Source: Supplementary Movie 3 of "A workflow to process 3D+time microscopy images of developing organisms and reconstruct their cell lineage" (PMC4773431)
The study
The authors build software that finds nuclei, outlines nuclei and membranes, and tracks cells in 3D time-lapse images of live zebrafish, ascidian and sea urchin embryos.

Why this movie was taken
It shows the raw sea urchin (Paracentrotus lividus) data, before any detection or tracking. The species and data set (probably Pl1) are inferred from the view, stages and time step. Eggs were injected with H2B-mCherry mRNA (nuclei) and eGFP-HRAS mRNA (membranes); no other treatment is described. Colours are display colours: nuclei blue-green, membranes orange. Single panel: a 3D rendering from two-photon laser scanning, lateral view, animal pole up, starting at the 32-cell stage. One frame about every 207 s (Pl1), 91 frames; the printed clock runs from 4.33 to 9.50 h post fertilization. No scale bar is visible in the frames supplied; the Pl1 imaged field is 280 × 280 µm and 86 µm deep.

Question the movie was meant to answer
How do the number, size, shape and arrangement of cells and nuclei in the whole embryo change, if at all, over this period?

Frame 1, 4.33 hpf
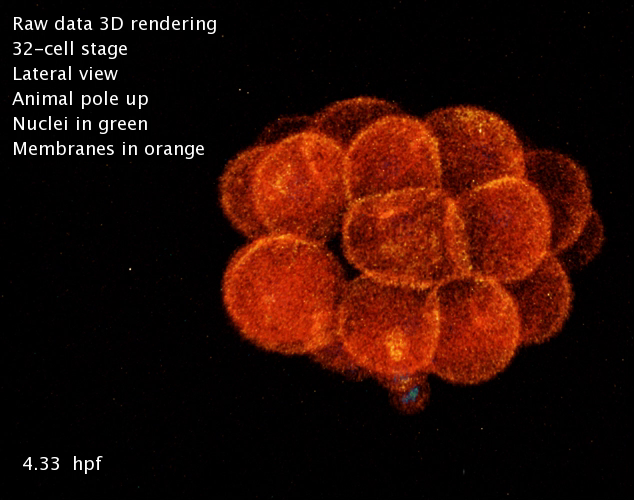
The sea urchin embryo is cleaving: a fixed volume of egg cytoplasm is being partitioned into smaller cells, with no growth between divisions. From other work, early cycles are fast and run largely on maternal supplies. An unequal fourth division sets up mesomeres at the animal side, larger macromeres below them and tiny micromeres at the vegetal pole, which later act as a signalling centre and produce skeleton-forming cells. Divisions then slow and lose synchrony as the cells form an epithelium around a blastocoel. eGFP-HRAS outlines the cells and H2B-mCherry binds chromatin, so the movie can follow cell number, size and packing alongside nuclei.

At the labelled 32-cell stage, the blastomeres are large, rounded and stacked in tiers, bulging outward with clefts between them, so they adhere but have not yet formed a smooth epithelium. The large vegetal cells are probably macromere daughters, and the much smaller cell protruding at the vegetal pole is probably a micromere descendant. It holds the only distinct H2B signal, a compact patch that could be condensed chromosomes or simply a small nucleus. Other cells surely have chromatin too; their reporter is probably still scarce or diluted, so nuclear number and cycle phase cannot be read yet.

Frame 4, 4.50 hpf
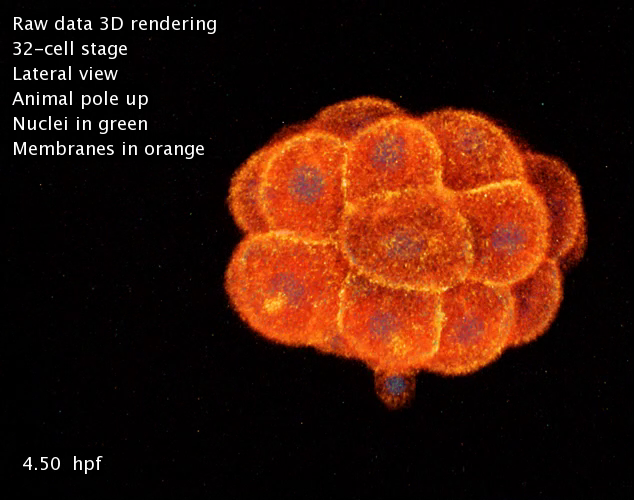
The blastomeres are settling into interphase after a cleavage and tightening against one another. The rounded cells flatten where they meet, the open cleft beside the left vegetal blastomere closes, and the eGFP-HRAS borders become straighter shared contacts. The outer outline draws in slightly. From other work, mitotic cells round up, then relax and spread their adhesions afterwards. Here that probably reflects falling cortical tension plus cadherin-based adhesion, an early step toward an epithelium. The visible cells do not divide.

Most front-facing blastomeres now show one broad, diffuse H2B patch, consistent with decondensed interphase chromatin, and the small vegetal cell's patch is rounder than before. The nuclei appear in many cells within one time step, too abruptly for slow reporter synthesis alone, so my scarcity explanation is weakened. Nuclear import after mitosis could contribute, but the membrane signal brightens too, so a detection or display change is also likely and the timing cannot mark nuclear reformation.

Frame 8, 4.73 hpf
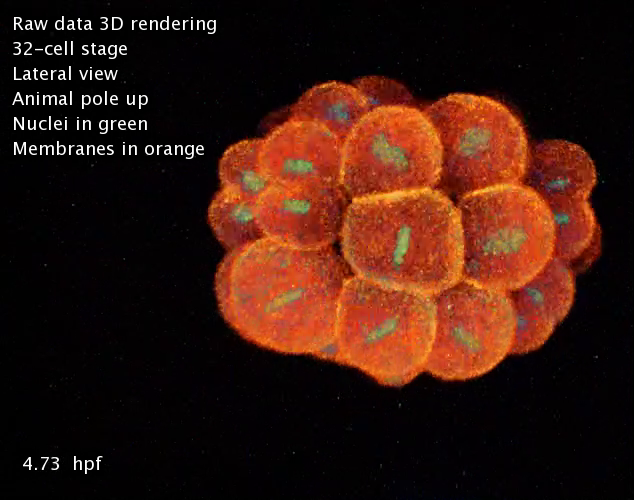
The embryo is entering its next cleavage as a staggered wave, so the earlier diffuse patches were a short interphase leading into mitosis. H2B condenses into compact plates, first in an animal-side blastomere at the left by 4.56 hpf, then in the central and vegetal cells by about 4.68. The leading cell holds its plate for at least two time steps, then separates its chromosomes and cleaves within one step of about 3.5 min. Its daughters stack along the animal-vegetal axis, at right angles to the plate. Its left neighbour and a right-hand cell also divide. The central cell's upright plate predicts side-by-side daughters.

Blastomeres round up and reopen clefts, probably through rising cortical tension. A perinuclear eGFP-HRAS cluster in the left vegetal cell disperses as mitosis begins, perhaps mitotic breakup of Golgi or endosomes. The small vegetal cell withdraws from view, probably tucked behind its larger neighbours; its loss is not shown.

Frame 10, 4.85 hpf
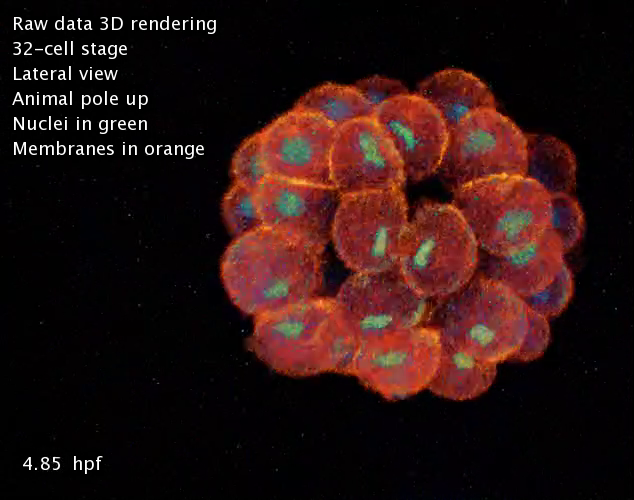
The division wave now sweeps through the remaining front-facing blastomeres, which split their chromosomes and cleave within about 7 min. By 4.79 hpf the left vegetal, upper animal and right-hand cells hold two H2B masses inside an undivided outline, while the central cell's plate has only thickened. By 4.85 hpf all have cleaved. Condensed H2B bars lie close to many new boundaries, so the furrows closed before the chromatin decondensed into interphase form; the left animal pair, which divided earlier, already has rounder, more diffuse nuclei.

Spindle orientation does not simply follow tier. The central and upper animal cells give side-by-side daughters, but the right-hand animal cell, like the earlier left leader, gives upper and lower ones. All three visible vegetal cells also split into upper and lower daughters. In P. lividus the sixth cleavage divides macromeres equatorially into the veg1 and veg2 tiers and both animal tiers meridionally (PMC9664562), so the vegetal daughters are probably those founders, while the flank animal cells either deviate or are seen at an angle.

Daughters round up and gaps open between them, probably because cortical tension outweighs adhesion, exposing what may be the blastocoel.

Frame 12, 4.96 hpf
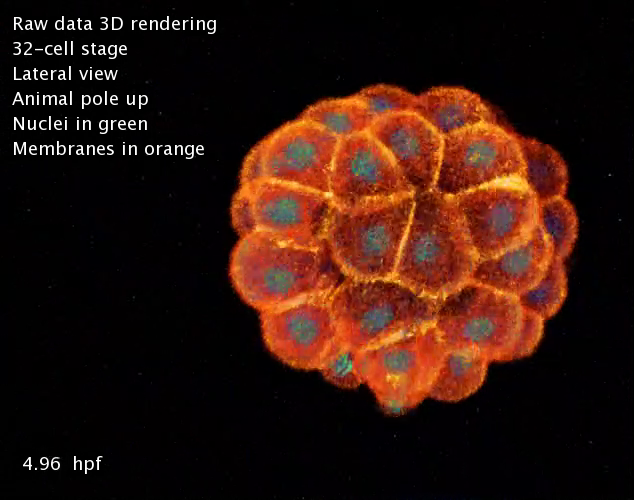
The large blastomeres are leaving mitosis and recompacting, repeating the interphase relaxation seen before this division. Their H2B bars loosen and round into broad, diffuse nuclei. In the central sister pair the nuclei also move away from the new boundary toward the cell centres, probably carried by microtubule asters, which centre nuclei in other large embryonic cells. As the cells flatten together, their shared contact lengthens into a straight wall; the gap above them narrows by 4.91 hpf and closes by 4.96, while the left cleft nearly seals. Falling cortical tension and renewed cadherin adhesion would explain this. eGFP-HRAS is strongest where two membranes abut, but outer edges brighten too, so it does not measure adhesion.

Vegetally, a small cell shows bright, compact, streaked H2B, probably mitotic chromatin, while its larger neighbours are in interphase. Another H2B patch lies at the protruding vegetal tip. These are probably micromere descendants, which divide later than other blastomeres in other sea urchin work.

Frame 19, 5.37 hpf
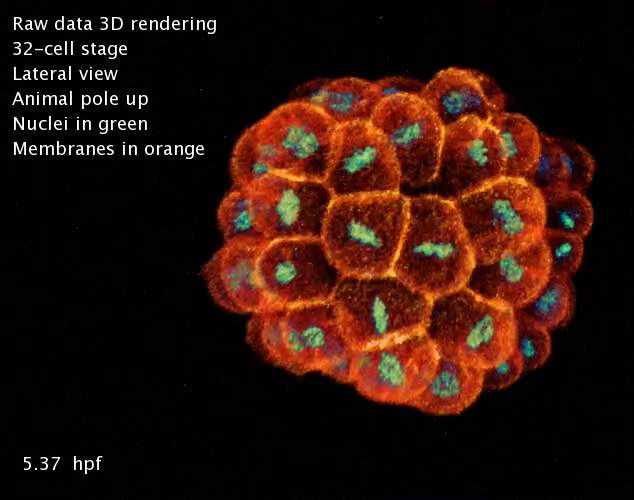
The embryo completes another short interphase and re-enters mitosis. Until 5.14 hpf the blastomeres stay tightly compacted and the outline smooths, while their nuclei become larger and rounder, probably through nuclear import and DNA replication. Two compact H2B bodies appear at the vegetal tip at 5.08, when the large blastomeres are in interphase. They are probably dividing micromere descendants; P. lividus large micromeres divide about 20 min after the other cells (PMC9664562).

By 5.25 hpf chromatin condenses first in the left animal pair, the probable veg1 cell below it and an animal-side cell at the right. Only the pair's parent led the previous wave, so inherited phase is at most part of the cause. The right-hand animal cell and the left veg1 cell each appear to have become two by 5.37, while the left pair still holds unseparated chromosomes. The central sisters stay in interphase through 5.31, then both hold metaphase plates by 5.37, about 38 min after their parent did.

The probable veg1 cell below the centre holds an upright plate for two time steps, predicting side-by-side daughters, whereas the central sisters' flatter plates predict mainly upper and lower ones. Spindles are therefore turning relative to the previous division. As cells round up, clefts reopen and the embryo's projected area swells by about 20%, so compaction is still reversible and cycle-coupled.

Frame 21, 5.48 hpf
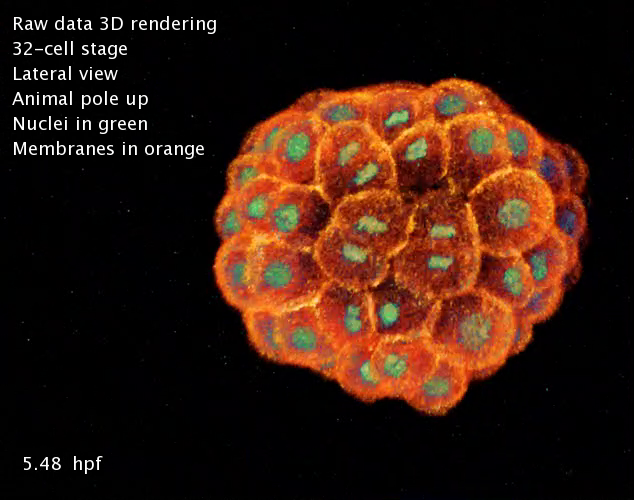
The embryo carries its division wave into the central blastomeres, which pass the metaphase checkpoint almost together. Both sisters still hold H2B plates at 5.42 hpf, at least 3.5 min after alignment, and by 5.48 each has two separated chromosome bars. They elongate along the spindle, and the left sister's waist begins to indent, probably as an actomyosin ring assembles, but no H2B-free wall crosses either cell yet. The upper-left neighbour matches this phase.

The probable veg1 cell runs one step ahead: its chromosomes are apart at 5.42, and by 5.48 a new membrane separates side-by-side daughters with rounding nuclei. The predicted orientations are thus borne out. These cells divide roughly at right angles to their previous division, as when centrosomes migrate perpendicular to the old spindle, though cell shape could also steer them.

Left-flank cells already have round, diffuse interphase nuclei. The gap above the central sisters widens at metaphase, then narrows as they elongate.

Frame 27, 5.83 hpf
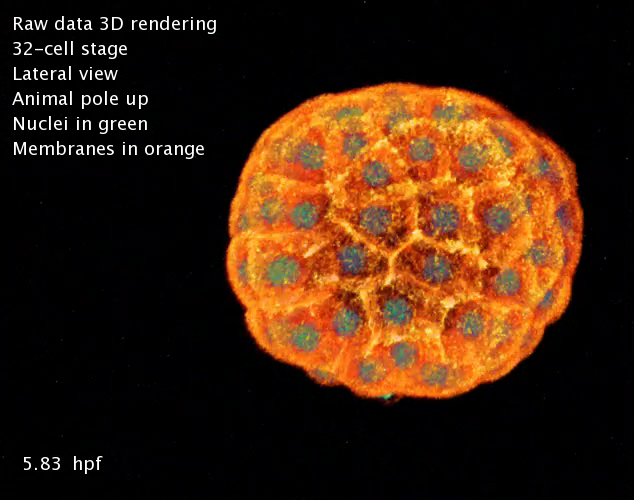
The embryo completes this division wave and compacts into its smoothest epithelium-like form so far. The central sisters cleave by 5.54 hpf into the predicted upper and lower daughters. A large lower-right cell is the latest visible divider in the front-facing sheet, still holding condensed chromatin at 5.54 and showing two adjacent nuclei by 5.60.

The daughters recompact within one or two time steps. The gap among the four central cells closes by 5.60, and the upper-left and lower-right cousins share a short oblique wall between two three-way junctions. Falling cortical tension with renewed cadherin adhesion probably drives this, as after earlier divisions. The smaller cells now form polygons, and the outline loses its bulges.

Front-facing nuclei stay round and diffuse through 5.83, so the large cells are in a shared interphase. A tiny cell protruding at the vegetal margin holds compact H2B at 5.83; it is probably a micromere descendant keeping its own division schedule. From about 5.71 a granular eGFP-HRAS haze brightens over the whole embryo while H2B dims in every cell, more like a frame-wide detection or display change than membrane delivery, so the dimming need not mean H2B loss.

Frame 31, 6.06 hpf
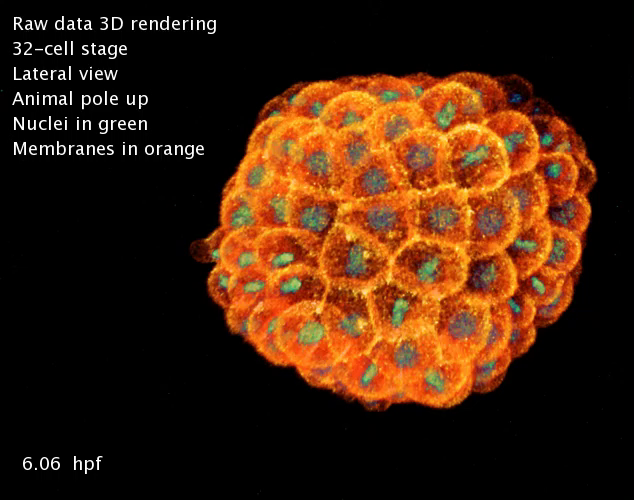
The embryo leaves its shared interphase in another staggered division wave. The left flank is again among the leaders, through the daughters of the left veg1 cell rather than of the animal pair above it. Two neighbouring cells begin condensing chromatin by 5.88 hpf and hold plates by 5.94. The nearer cell is in anaphase by 6.00, and by 6.06 both have become upper and lower daughters with compact H2B bars. An animal-side cell at the right rim keeps pace, bulging with compact H2B at 5.88 and showing two separate bodies by 6.00. Central chromatin is only now condensing, about 40 min after the last central metaphase.

The central sisters' daughters have already diverged: both lower ones hold irregular H2B plates or near-plates, while their upper sisters keep diffuse nuclei. Inheritance alone therefore cannot set phase; unequal cytoplasm, regional control or chance variation in cycle length probably contributes. Leaders on both flanks, and animal-side plates at the right, argue against a simple animal-vegetal gradient.

Rounding reopens the smooth surface, so adhesion still yields to cortical tension. Many cells bulge before visible condensation, perhaps from early mitotic tension or less crowding by neighbours. Another small cell at the vegetal margin holds compact H2B at 5.94, again probably a micromere descendant out of step with the rest.

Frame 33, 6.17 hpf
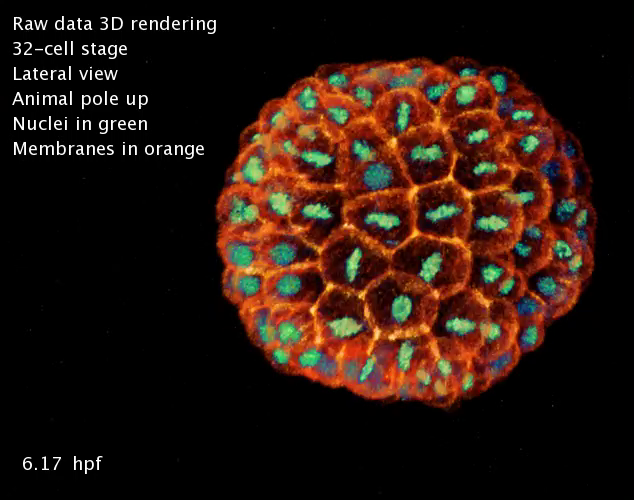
The embryo carries its division wave across the centre, and the upper daughters of the central sisters catch up with the lower ones. Their H2B condenses by 6.11 hpf and forms flat plates by 6.17, while the lower cells hold upright plates throughout. The lag is thus only one or two time steps. The lower pair's plates predict side-by-side daughters, a right-angle turn from their last division. The upper pair's predict upper and lower ones, so the alternation I described does not hold everywhere. An animal-side cell at the right separates its chromosomes by 6.17. One upper-left cell keeps a diffuse nucleus, while the left-flank pair's bars round into interphase nuclei.

The outline smooths and clefts become shallower while many cells are still in metaphase, as polygons meeting at sharp junctions. Compaction may therefore begin before mitosis ends, with neighbours, adhesion or attachment to the hyaline layer constraining rounding. That reading is not secure: smaller cells make shallower bulges by geometry, dimmer outer membranes accentuate the contacts, and the embryo's projected area stays about 15% above its value in the preceding interphase, so the mitotic swelling itself has not relaxed.

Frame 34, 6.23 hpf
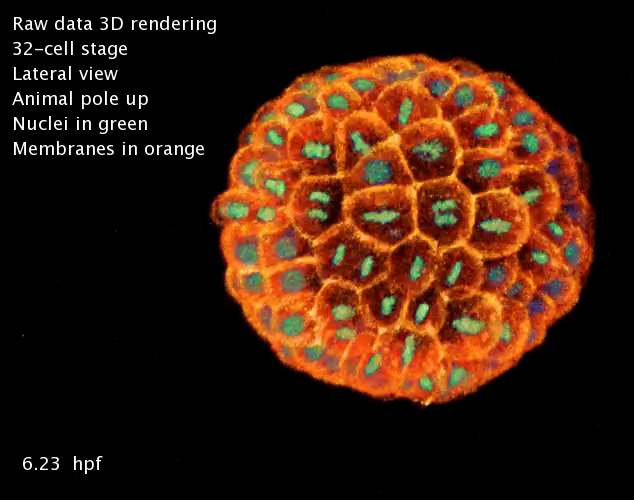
The embryo pushes the wave through anaphase and cytokinesis in its centre, with the lower daughters of the central sisters still leading. Both split side by side as their plates predicted: the right one is already divided by a membrane, while the left one has two H2B bars but no clear wall. Of the upper pair, the right cell has just entered anaphase, along the predicted upper-lower axis, and the left cell still holds its plate. The lower cells' lead is thus kept at about one time step.

A cell below them goes from a single condensed H2B mass to two walled-off daughters within about 3.5 min, so chromosome separation and furrowing remain fast. The upper-left laggard is still in interphase.

The dividing central cells stay in their polygonal contacts, supporting the view that rounding is now constrained. Both daughters also keep a surface position, so these spindles probably lie in the epithelial plane, which enlarges the sheet's cell number without stacking layers.

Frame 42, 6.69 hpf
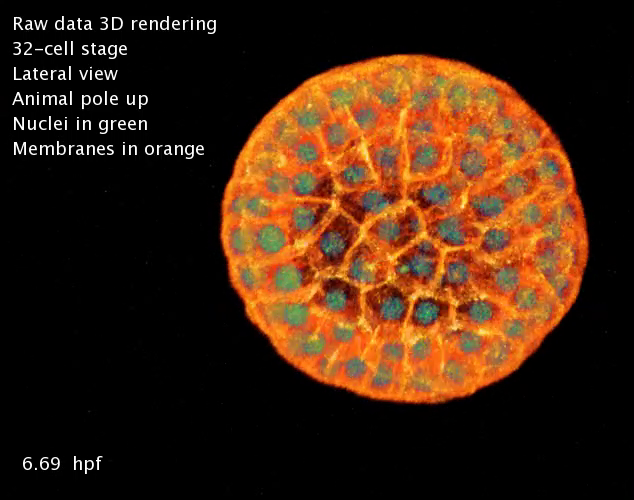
The embryo finishes this division wave and enters a shared interphase. The left upper daughter of the central sisters reaches anaphase by 6.29 hpf, and its two nuclei are walled off by 6.40 along the predicted upper-lower axis. The upper-left laggard condenses only by 6.29, keeps condensed chromatin through 6.46, and has separated side-by-side chromosomes at 6.52. It therefore starts late and probably spends slightly longer in mitosis than its central neighbours, perhaps through slow chromosome alignment. It stays round among straight-walled interphase cells, so packing does not prevent mitotic rounding.

The daughters tighten into a smooth sheet by 6.40, and all clear front-facing nuclei are diffuse from 6.63. The embryo's projected area settles about 9% above its value in the previous interphase. In P. lividus total cell volume is broadly conserved at these stages (PMC5133568), so this probably reflects an expanding blastocoel or flatter cells rather than growth.

Left-flank cells last divided around 6.06 yet show no condensation by 6.69, whereas about 30 min separated their previous division from recondensation. Their cycle is probably lengthening, as average cycles do through generations in other P. lividus embryos (PMC5133568).

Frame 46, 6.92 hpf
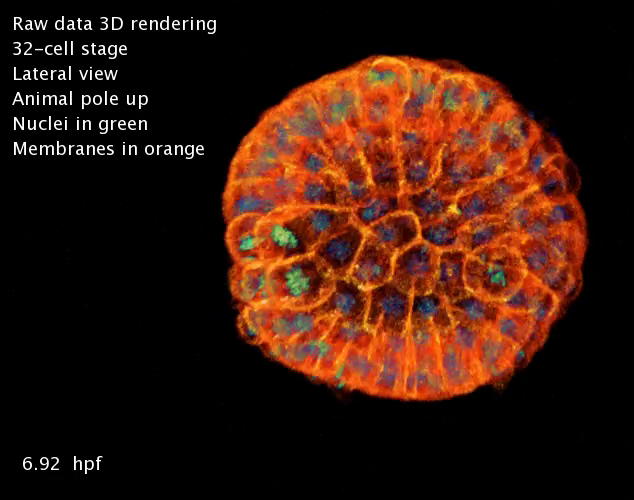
The embryo leaves its shared interphase in a new, more scattered division wave. The left flank, probably veg1 descendants, is again among the first: its cells bulge by 6.80 hpf, then hold bright, irregular H2B masses by 6.92, probably chromosomes still assembling on spindles. They last condensed around 5.88, so about 55 min separates these entries, against roughly 38 min before. This supports the suspected cycle lengthening. Early embryonic cycles in many animals virtually lack gap phases (PMC5295036), so adding them is one possible cause that nothing here reports.

The left flank is not the only leader. Two compact H2B bodies appear at the right rim by 6.86, perhaps separating sisters, and a cell right of centre condenses from 6.86. That cell becomes nearly circular among polygonal, interphase neighbours, so mitotic rounding is cell-autonomous and the sheet still accommodates it. Most central nuclei remain diffuse.

The eGFP-HRAS haze fades in a single time step over dividing and interphase cells alike at 6.92, so it probably reflects detection or display rather than a change in the cells.

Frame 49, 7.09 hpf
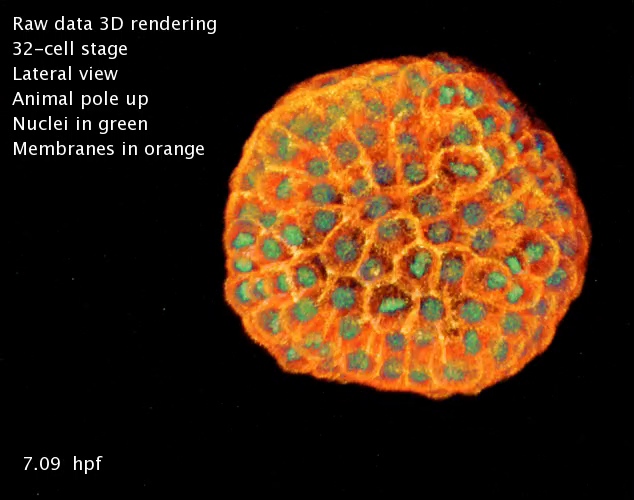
The embryo extends this division wave as a mosaic rather than a sweep, with neighbouring cells entering mitosis independently. The left-flank leaders finish first: the upper cell's chromosomes separate by 6.98 hpf while the lower still holds a plate, and both areas contain rounder daughter nuclei by 7.09. The rounded right-hand cell separates its chromosomes by 7.03. An animal-side cell on the right rounds up at 6.98 and has two side-by-side H2B masses by 7.09.

In the centre, one cell condenses at 7.03 and holds a flat plate by 7.09, and another just above it then condenses upright, beside neighbours with diffuse nuclei. Central metaphases last clustered near 6.17-6.23, so cycle lengthening probably reaches beyond the left flank. As cycles slow, small differences in interphase length probably accumulate and erode synchrony; in a cohort of P. lividus embryos such accumulated variation was enough to explain the spread of division times (PMC5133568).

The eGFP-HRAS haze returns mid-wave, so it does not track interphase; a detection or display change remains likelier.

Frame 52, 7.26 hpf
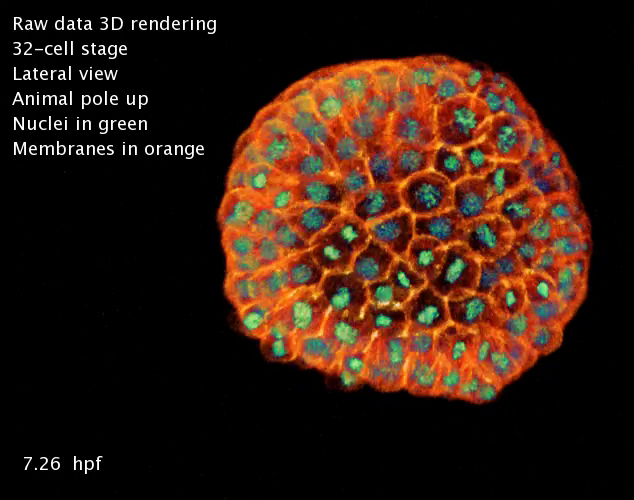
The embryo's scattered division wave now spreads through the centre and into vegetal cells, so prophase, metaphase, anaphase and interphase cells sit side by side. The central cell with the flat plate holds it through 7.15 hpf and by 7.21 has separated its chromosomes into upper and lower sets; a granular new border lies between the daughters by 7.26. The cell just above is slower: its H2B stays irregular until 7.21, probably while chromosomes align, then splits obliquely by 7.26. A left-central cell goes from condensing to separated chromosomes in about 7 min.

Most daughters separate across their parent's plate, but an animal-side cell with a flat H2B mass at 7.09 gives side-by-side daughters by 7.21. Its spindle probably rotated or had not finished assembling, so I trusted early plates too much.

A newly rounded upper-central cell and two animal-side cells show coarse, condensing chromatin, while small cells bulging at the vegetal-left edge hold compact H2B. With no growth evident, these divisions pack more, smaller cells into the same sheet.

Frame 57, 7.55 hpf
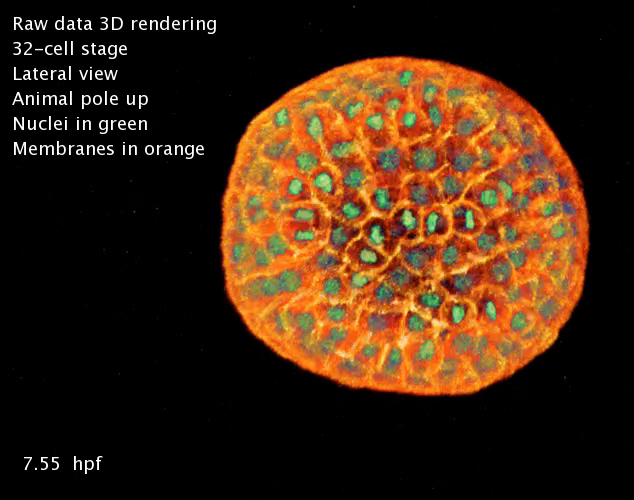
The embryo completes most of its scattered division wave and tightens into a smoother, finer-grained sheet. The newly rounded upper-central cell aligns a plate by 7.32 hpf and has two separated H2B masses by 7.38. Just below it, two cells with condensing chromatin at 7.38 both form plates by 7.44. The right one is in anaphase at 7.49, while the left keeps its oblique plate one step longer, yet both yield daughters by 7.55. Neighbours thus differ by only minutes in leaving metaphase, probably because each passes its own spindle checkpoint. These aligned plates predict the daughters' positions well, unlike the early mass that misled me.

Most other nuclei are diffuse by 7.55, though a left-central cell still holds two stacked anaphase bars and several animal-side cells keep compact chromatin. Marginal bulges flatten by 7.44 despite continuing divisions, probably as post-mitotic cells re-adhere and stiffen the sheet.

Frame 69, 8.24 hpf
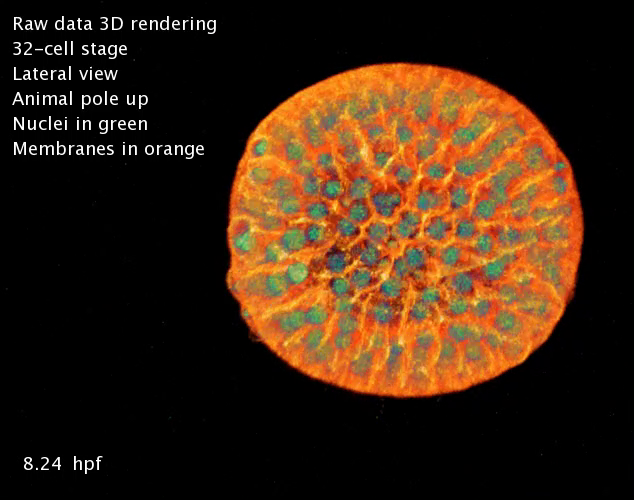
The embryo closes this division wave with a few stragglers while most of the sheet rests in interphase. The upper-left animal-side stragglers still hold condensed chromatin at 7.67 hpf and are separating by 7.78. A rounded vegetal cell condenses by 7.60 and splits into upper and lower sets by 7.72, so lateness is not confined to the animal side. A larger, rounded animal-side cell nearer the centre keeps an oblique plate at 7.78 and divides across it by 7.90. Its neighbour has irregular, roughly triangular H2B at 7.90, a plate by 8.01 and two masses by 8.07, probably after slow chromosome alignment. The earlier upper-left laggard's two daughters appear to stay in interphase until about 7.78, so the oblique-plate cell is probably not one of them, though the triangular one might be. Inherited delay is thus unproven; in other P. lividus embryos a daughter's cycle length did not depend on its mother's (PMC5133568).

H2B almost vanishes from every cell at 7.84 and returns one step later, a display or detection change rather than biology. By 8.24 nearly all nuclei are small, round and diffuse. One left-flank nucleus is brighter and the margin there bulges slightly, perhaps an early prophase about 80 min after that region last condensed; if so, the cycle has lengthened again.

The outline rounds out, and lateral walls radiate toward the rim between closely packed cells, consistent with a cohesive single-layered blastula epithelium, although the blastocoel is not visible.

